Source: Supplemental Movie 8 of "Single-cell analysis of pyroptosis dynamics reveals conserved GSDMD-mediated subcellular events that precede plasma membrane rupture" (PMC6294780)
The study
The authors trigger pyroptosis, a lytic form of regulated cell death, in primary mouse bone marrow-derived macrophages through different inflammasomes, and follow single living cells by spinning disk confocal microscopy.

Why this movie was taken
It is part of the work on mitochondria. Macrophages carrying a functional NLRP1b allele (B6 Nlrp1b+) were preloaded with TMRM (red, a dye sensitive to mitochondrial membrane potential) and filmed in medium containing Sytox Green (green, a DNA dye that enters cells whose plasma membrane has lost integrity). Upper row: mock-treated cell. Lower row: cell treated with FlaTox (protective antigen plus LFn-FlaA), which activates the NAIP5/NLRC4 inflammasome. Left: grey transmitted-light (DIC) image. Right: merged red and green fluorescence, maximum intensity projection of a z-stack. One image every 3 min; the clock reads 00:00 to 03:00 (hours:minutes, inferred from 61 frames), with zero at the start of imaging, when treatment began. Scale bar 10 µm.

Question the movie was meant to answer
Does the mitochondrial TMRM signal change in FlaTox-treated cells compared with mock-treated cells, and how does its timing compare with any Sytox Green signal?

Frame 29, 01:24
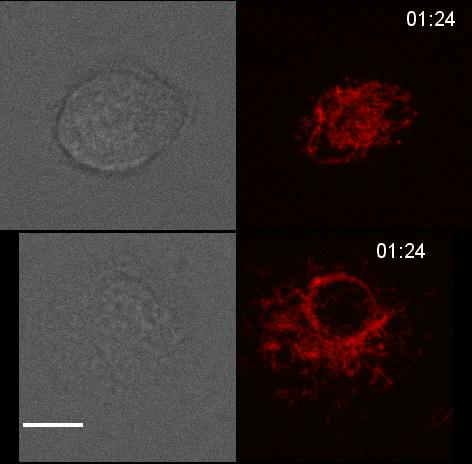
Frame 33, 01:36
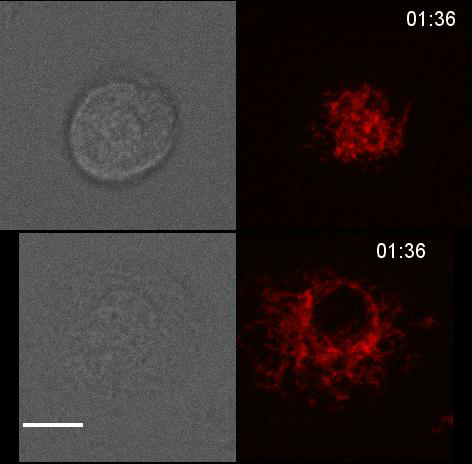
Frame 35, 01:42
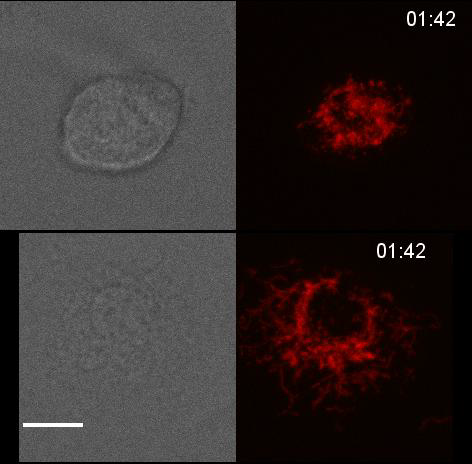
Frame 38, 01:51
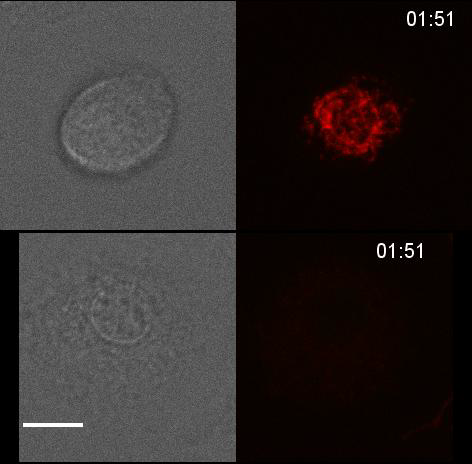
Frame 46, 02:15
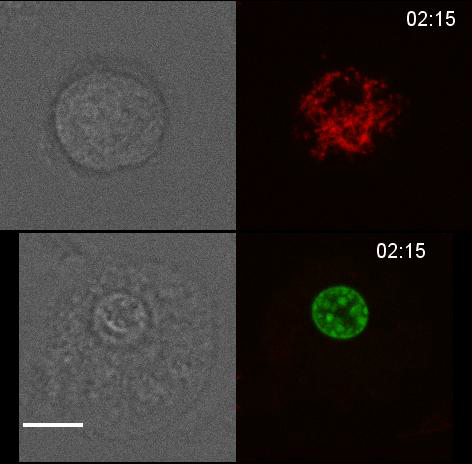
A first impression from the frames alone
Mitochondria discharge together, and most TMRM leaves the cell, before Sytox reaches DNA. Seen: TMRM is bright in all mitochondria at 01:48. At 01:51 no mitochondrial structure remains, only a dim haze with no Sytox. The notes place the first faint nuclear Sytox at 01:54, and it is clear at 01:57. There is no spreading front, no surviving subset of mitochondria and no bright cytosolic stage. Known: TMRM follows both the mitochondrial and the plasma membrane potential. If mitochondria alone failed, much of the dye should remain for a time in a still-negative cytosol. Inference: the plasma membrane probably depolarized or began leaking ions within the same 3 min, so the apparent order (mitochondria, then membrane) may reflect the different sensitivity of the two dyes. A fast dye release between frames cannot be excluded.

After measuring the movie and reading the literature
Mitochondrial dye vanishes just before membrane leak shows
In one dying macrophage the dye that marks charged mitochondria left almost completely between two images 3 minutes apart, without visibly filling the cell, and the first trace of membrane leak appears in the same or the next image; which membrane failed first was not tested.

What is untested comes first. No movie here measures plasma membrane voltage, none has an uncoupler control, and images are 3 min apart. Which membrane fails first cannot be decided.

What is seen. One FlaTox-treated macrophage keeps a bright mitochondrial network until 01:48. Three minutes later every mitochondrion is dark: TMRM falls by 83% in one step, after seven frames that varied by 2-3%. There is no front, bright subset or dye-filled cytosol; red over the nucleus falls. Mock mitochondria and the neighbour's mitochondria in the same panel are unchanged, so the event is real. At 01:51, said to be free of Sytox, the nucleus has a rise of one grey level not seen before, suggestive only in compressed video. The nuclear outline becomes visible in the same frame.

Does it repeat? In 3 of 3 TMRM movies of pyroptosis structure vanishes one frame before measurable Sytox, without a bright cytosol. The abrupt form is in 1 of 3: the LeTx cell passes through half brightness and the LPS cell fades over 15 min. The one GSDMD-deficient cell keeps its dye. These are chosen cells. In the 28-cell plots some lose TMRM 18-39 min before Sytox, and several keep 30-95% after it.

Meaning. TMRM is held by two voltages in series (established knowledge). If mitochondria alone failed, diffuse dye should linger, as in neurons 2 min after FCCP (PMC3587568). Its absence favours early loss of plasma membrane voltage too, as does Ca2+ entry before PI; this is inference. Against it stand the cells that stay TMRM-positive after Sytox entry, the long leads, and a haze of about 7% that decays only after the drop, as freed cytosolic dye would. Projection also under-reports diffuse dye. I put leak-first near one half and mitochondria-first near one third.

Timing. Sytox Green was at 10 nM and took about 12 min from the dye loss to reach half its plateau, so first visible Sytox is a late sign of leak in this cell.

In print. The paper reports TMRM loss before Sytox and plots abrupt single-cell drops. Figure 3e is this cell but skips the two frames between which the dye vanished. The nearest study, on the same NAIP/NLRC4 pathway, found TMRM falling within 1 min of Sytox Blue entry, GSDMD-dependently (PMC5682879). Near-coincidence is therefore known; what remains is an untested control experiment, not a discovery.

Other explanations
1. Mitochondria fail first (GSDMD attack, or Ca2+-driven failure), and the freed dye leaves the washed cell within 3 min: about 35%. For: authors' reading; average curves; leads of up to 18-39 min without Sytox; small haze that decays after the drop. Against: no diffuse bright stage in 3 of 3 cells. Decided by FCCP alone and a voltage dye.
2. Large pores open first and Sytox lags because of the low dye concentration: about 10%. For: possible Sytox trace in the dye-loss frame. Against: long leads in the plots; TMRM needs no pore. Overlaps with the best explanation.
3. Focus, bleaching, laser, projection or display artefact: under 5%. The neighbour's mitochondria and the mock cell are unchanged and nuclear texture stays sharp. Projection and compression can hide part of the diffuse dye, not the loss of structure.

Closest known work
Nearest: PMC5682879 (opened, passages). Macrophages given RodTox, which also triggers NAIP/NLRC4, with TMRM and 1 µM Sytox Blue: TMRM starts to fall within 1 min of Sytox Blue influx, GSDMD-dependent, no TMRM spike. Same cell type, pathway and near-coincidence. Differs in dye and its 100-fold higher concentration; no discussion of plasma membrane voltage found in the passages. Left as new: only that this cell's whole discharge fits in one 3 min step without a bright cytosol, and the untested voltage reading.
PMC6294780 (opened): the source.
PMC3587568 (opened, passages): FCCP on neurons with 100 nM TMRM gives diffuse cytosolic dye at 2 min and higher whole-cell signal; supports the premise in another cell type.
PMC8748731 (opened, passages): GSDMD pore currents in lipid bilayers; no macrophage voltage trace in the passages.
PMC10627182 (opened, passages): TMRM and FCCP in cardiomyocytes; not informative on dye exit.
PMC9943860 (opened): no TMRM match.
PMC10611922 (abstract only): organelles stay in pyroptotic corpses.

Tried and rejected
Lost illumination, bleaching or display change: rejected by mock cell and neighbour. Slow decline before the drop: none in frames 31-37. Bright cytosolic or nuclear stage: nuclear red falls 24 to 12.7, and falls in movie 7 too. Single-step loss as a rule: rejected, 2 of 3 cells fade over 3-15 min. A one-frame lead as a rule: rejected by the 28-cell plots. "No Sytox at 01:51" as a firm statement: weakened. Movie 16 as a voltage test: it shows Ca2+ only. Higher probability for the leak-first reading: lowered because some plotted cells keep TMRM after Sytox entry.

